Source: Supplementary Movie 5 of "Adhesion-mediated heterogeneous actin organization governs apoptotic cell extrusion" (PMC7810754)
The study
The authors use a laser to induce apoptosis in single cells of MDCK (dog kidney epithelial) monolayers and study how neighbouring cells push the dying cell out of the sheet, and what actin structures and adhesions to neighbours and to the substrate contribute. Some monolayers sit on substrates printed with circular nonadhesive patches, where cells cannot attach.

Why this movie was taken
It belongs to the nonadhesive-patch experiments, where radial actin cables connect to an actin purse-string ring around the extrusion site. A UV laser was used to cut a radial cable. The cells stably express mCherry-E-cadherin (cell-cell junctions, apparently magenta) and carry GFP-actin (apparently green); the colours are inferred from the text, and GFP brightness differs between cells. Single panel, live confocal imaging. The printed clock runs from -8 to 92 s, about 4 s per frame; time 0 is presumably the cut. Scale bar 10 µm. The patch diameter and exact cut position are not stated for this movie.

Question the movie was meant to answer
What, if anything, happens to the purse-string ring and the rest of the cell after a radial actin cable is cut?

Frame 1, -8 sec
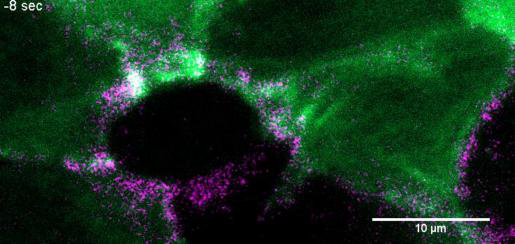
An epithelial sheet removes a dying cell by having its neighbours close in beneath it while staying joined through E-cadherin. Where the substrate offers adhesion, neighbours can crawl inward on lamellipodia. Over a nonadhesive patch they have no foothold and depend more on a contractile actomyosin purse-string, a ring linked from cell to cell through the junctions. In this study radial actin cables also connect to that ring, probably anchoring it to adhesions outside the patch. Cutting one cable tests whether it bears tension: a loaded cable should recoil, and the ring and cell margin it holds should shift.

Eight seconds before the presumed cut, the neighbours surround an oval space about 13 by 8 µm, almost empty of both markers, which is probably the extrusion site over the patch. E-cadherin lies in patches around the rim, so the neighbours still appear joined there. GFP-actin is concentrated along the upper-left rim and weak along the lower one, but unequal expression between cells means that this need not be a gap in the ring. In the large neighbour to the right, short actin bundles run obliquely up to the junction-rich rim, and longer, fainter fibres cross the cell body. These bundles are candidate radial cables; their tension cannot be judged from a still frame.

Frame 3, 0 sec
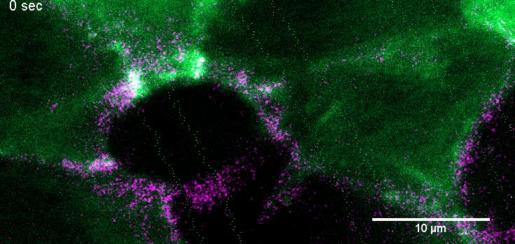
The cut has probably just landed on the short actin bundle closest to the extrusion site in the large right-hand neighbour. That bundle was still intact at -4 s. By 0 s it has almost vanished, along with the actin- and E-cadherin-rich spot where it met the rim, while a parallel bundle about 1.7 µm deeper in the cell stays in place. The loss spans several micrometres, wider than one bundle, so local bleaching by the laser must be considered as well as severing.

The rest of this cell also loses about a fifth of its GFP-actin, most near the cut, while the bright and left-hand neighbours keep theirs. The dimming therefore belongs mainly to the struck cell: probably mobile GFP-actin has been bleached and is mixing through the cytoplasm, although leakage through a wounded membrane or local disassembly is possible.

The E-cadherin zone beside the lost bundle has thinned from a broad patch to a narrow band along the rim, and its total signal has fallen by nearly half. This fits bleaching or destruction of its outer part better than simple narrowing of a released junction. The margin of the space has hardly moved and the actin arc on the rim's bright neighbour is unchanged, so no clear recoil of the ring is visible yet.

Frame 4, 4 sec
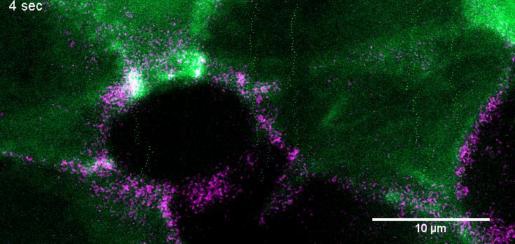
The rim now appears to recoil on the side that lost its actin bundle. The inner edge of the right-hand neighbour's E-cadherin has moved about 0.3 to 0.5 µm toward the extrusion space, most where the bundle had met it, and the actin margin has moved about 0.2 to 0.4 µm the same way. Because these inner edges face away from the bleached zone, lost signal alone is an unlikely explanation. The opposite rim and this cell's far junction stay within about 0.1 µm, so drift of the whole field is also unlikely. The surviving parallel bundle seems to shift about 0.2 µm deeper into its cell, close to the noise. A local inward movement suggests that the bundle carried tension, pulling the junction outward; purse-string tension, or pull from attachments across the ring, probably now draws that rim inward. The shift still needs to persist in later frames.

The last faint remnant of the bundle has gone, and GFP-actin throughout the cut cell is down by nearly 30% since before the cut, consistent with a bleached or leaking mobile pool spreading through it. E-cadherin remains as a thinner, beaded but largely continuous line, so the neighbours seem still attached there. The actin arc on the bright neighbour's rim stays bright.

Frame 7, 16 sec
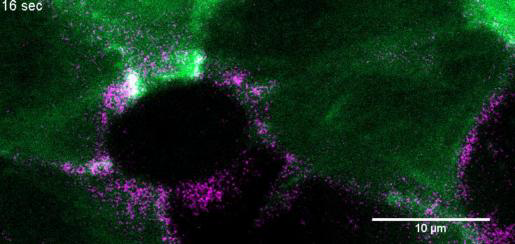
The recoil has persisted and is now slowing. The junction of the right-hand neighbour has crept roughly another 0.3 to 0.6 µm toward the extrusion space, mostly by 12 s. The movement is beginning to spread through the ring: the end of the actin arc nearest the cut cell and a cell-cell junction on the lower rim have each shifted about 0.3 µm in the same direction, away from the cut. The cut cell's far and lower outer junctions have not moved, so field drift is still unlikely. A quick first displacement followed by slower creep fits viscoelastic relaxation: the released rim is drawn inward against cortical and cytoplasmic drag, either by the ring's own contraction or by the attachments that still pull it from the opposite side.

The neighbour's GFP-actin margin follows its E-cadherin inward, so cell edge and junction seem to move together, although the E-cadherin line is more diffuse and patchy. Diffuse GFP-actin has partly refilled the darkest part of the cut zone while the rest of the cell dims slightly, as expected if mobile actin redistributes from unbleached cytoplasm. The actin arc stays bright and unbroken, so cutting one cable has not visibly collapsed the ring. The surviving parallel bundle is fainter but nearly stationary. No replacement bundle is visible at the cut.

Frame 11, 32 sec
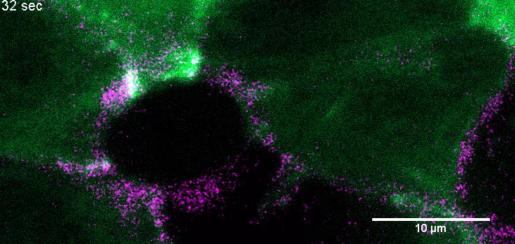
The response to the cut is now spreading around the ring as the local recoil slows. The released rim of the right-hand neighbour has crept a further 0.2 to 0.4 µm toward the extrusion space. The near end of the actin arc, on the bright neighbour's rim, has moved about 0.35 µm away from the cut, and the cell-cell junction on the lower rim about 0.5 µm the same way. The cut cell's far and lower outer junctions remain fixed to within about 0.1 µm, which argues against field drift: the ring and the cells joined to it are shifting while the sheet behind the cut stays anchored. With one anchor gone, the remaining pull on the other side of the ring is probably drawing it across, with the junctions passing the displacement from cell to cell; slower rearrangement of the sheet could contribute.

The space narrows along its long axis, but its opposite and lower margins move outward, so its area does not measurably shrink and this is not net closure. The arc persists, with its far end moving less than its near end. E-cadherin remains patchy but present along the released rim, so the neighbours have not visibly separated. The surviving bundle fades further but barely moves. No replacement cable has appeared, so any repair is slower than this half minute.

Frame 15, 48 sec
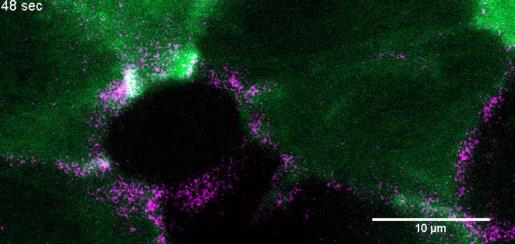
The released rim is approaching a stop while more of the ring continues to shift away from the cut. E-cadherin and the actin margin of the right-hand neighbour creep only about 0.2 to 0.3 µm further into the extrusion space, and the rim has not sprung back outward. The near end of the actin arc moves another 0.4 µm or so, the arc's far end hardly at all, and the cell-cell junction on the lower rim about 0.3 µm. The cut cell's far junction still holds its place. This uneven movement means that the arc is shortening rather than simply being carried along. Purse-string contraction in the bright neighbour, now opposed by one cable fewer, is one explanation; passive recoil of a stretched segment is another, and the frames do not separate them.

The space keeps the same area within measurement error, because its opposite and lower margins sit slightly further out as the cut side moves in. The surviving bundle is fainter but present, and E-cadherin still marks the rim. The remaining attachments and the stiffness of the cells probably share the load the lost cable carried. No replacement cable is visible.

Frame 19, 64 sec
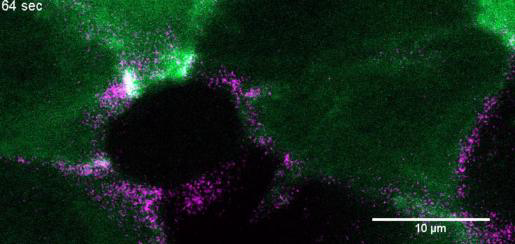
The cut side of the sheet has nearly come to rest, while the opposite part of the ring is still adjusting. The released rim of the right-hand neighbour stays displaced inward, and its E-cadherin varies in position only about as much as it flickers between frames. The near end of the actin arc and the cell-cell junction on the lower rim each move another 0.25 to 0.3 µm away from the cut, whereas the junctions at the far left rim and behind the cut cell hold their places. The arc stays bright and unbroken while it shortens, so losing one cable has still not collapsed the visible ring.

The extrusion space neither closes nor re-opens measurably between 48 and 64 s. This does not mean that the purse-string is idle: over a larger nonadhesive patch in this study, an uncut ring took hours to narrow by several micrometres, so normal closure would be invisible in 16 s. The surviving bundle continues to lose contrast with the cytoplasm; bleaching or focus could explain this, although slow disassembly is possible. No replacement cable has formed, and the released rim has not been pulled back outward, so there is no sign that the lost tension has been restored.

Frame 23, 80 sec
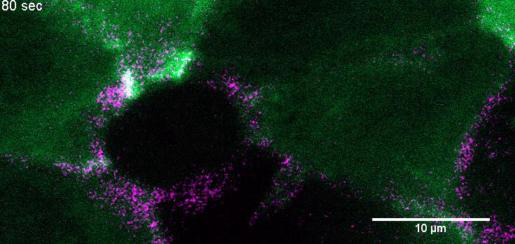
The cut side of the sheet holds its new position, while the actin arc on the bright neighbour's rim keeps shortening. From 64 to 80 s the arc's near end slides about 0.4 µm further from the cut and its far end only about 0.1 µm, so this part of the ring remains bright and probably contractile or still relaxing well over a minute after the cut. E-cadherin along the released rim of the right-hand neighbour stays patchy and displaced inward without measurable further movement, and the extrusion space neither closes nor gapes. Actin in the neighbours below the space is too dim to judge whether the ring is intact there.

E-cadherin along that lower rim looks more continuous at 80 s, where two patches were separated at 64 s. Sparse signal already came and went in the gap, so noise or a slight focus change is more likely than new junction assembly.

The surviving bundle in the right-hand neighbour is now barely distinguishable after a gradual fade. Bleaching or focus could explain this, although slow disassembly or loss of tension remains possible. No replacement cable is visible.

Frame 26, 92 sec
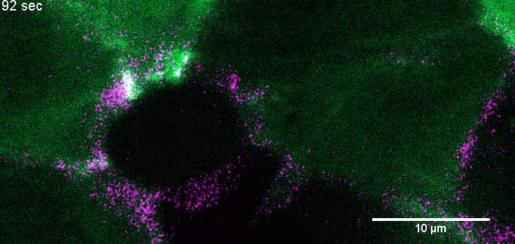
The sheet ends the movie near a new mechanical balance, with the rim on the cut side at rest and the actin arc almost so: its near end moves only about 0.1 µm from 80 to 92 s. The extrusion space does not measurably close or widen. E-cadherin along the released rim of the right-hand neighbour remains displaced inward, with no sign of a replacement cable pulling it back. The arc keeps its peak brightness, and small changes in its texture are within its usual flicker. The sparse stretch of E-cadherin on the lower rim is back, supporting noise or focus over new junction assembly at 80 s.

Overall, the quick, lasting recoil that began beside the cut suggests that the cable was under tension and pulled outward on the rim. The slower shift of neighbouring parts of the ring, while the cut cell's far junction stayed fixed, suggests that they shared this load through their junctions. The visible ring survived and was displaced rather than closed. With one cut and no control cut shown, laser damage to the nearby cortex could also have contributed.

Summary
MDCK neighbours enclose an extrusion space with an E-cadherin-linked rim and a partly visible actin ring. Background models suggest that the ring contracts inward while radial cables anchor it outward; over nonadherent gaps in keratinocyte sheets, closure depends on tension across the suspended tissue as well as on the purse-string (PMC4309897). At -8 s, short bundles in the right-hand neighbour met the rim. By 0 s the bundle nearest the rim had largely vanished. By 4 s its junction had moved about 0.3 to 0.5 µm inward, then crept to more than 1 µm, most of it by 48 s, as expected for a released, viscous cortex.

The movement spread. From about 8 to 16 s onward, the near end of the actin arc and a junction on the lower rim also shifted away from the cut, reaching about 1.8 and 1.5 µm by 92 s. The cut cell's far and lower outer junctions stayed within about 0.2 µm, so this was not field drift. The space narrowed by about 1 µm along its long axis, but its opposite and lower margins moved outward and its area stayed within about 5%. The ring was therefore displaced and reshaped, not measurably closed. The surviving bundle faded, and no replacement cable appeared.

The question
Partly answered. After the cut, the nearby rim moved inward, away from its lost anchor, while the visible ring neither collapsed nor gaped. This suggests that the cable bore tension and pulled outward, balancing the ring and its attachments on the other side. The clearest evidence is -4 versus 4 to 16 s at the rim, then the slower shift of the arc and lower junction to 92 s. The rest of the cut cell showed no large retraction: its far junction stayed in place, though its GFP-actin fell. Weak GFP-actin leaves the lower ring unassessed. Bleaching can mimic severing, cortical damage could itself cause movement, and there is one cut with no control, so the later creep cannot be assigned solely to the cable.

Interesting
First, the cut cell loses about a fifth of its GFP-actin at 0 s, nearly a third by 8 s and about 40% by 32 s, while the bright neighbour beside the arc keeps its signal. The early loss is graded from the cut, and the darkest zone partly refills as the rest dims, which favours a bleached mobile pool mixing through one cell. Membrane leakage or disassembly may add to it, and slower fading of other cells on that side points to some focus or imaging effect. Moderate confidence in the cell-specific early loss, low in its cause; test with sham bleaching, a membrane-integrity dye and a second actin marker.

Second, the broad E-cadherin zone beside the cut becomes a narrow line by 4 s, and its summed signal falls by about half. A junction that merely became steeper should keep its signal if it stayed in focus, so bleaching or destruction of its outer part is more likely. Moderate confidence; test with fast three-dimensional imaging and a membrane dye.

Third, the actin arc shortens by about 1.3 µm, roughly a quarter, because its near end slides away from the cut while its far end moves only about 0.5 µm. Contraction against a weaker opponent, or elastic recoil of a stretched segment, could cause this. High confidence in the movement, low in its cause, because movement before the cut is followed for only 8 s; test with myosin inhibition, traction imaging and uncut controls.

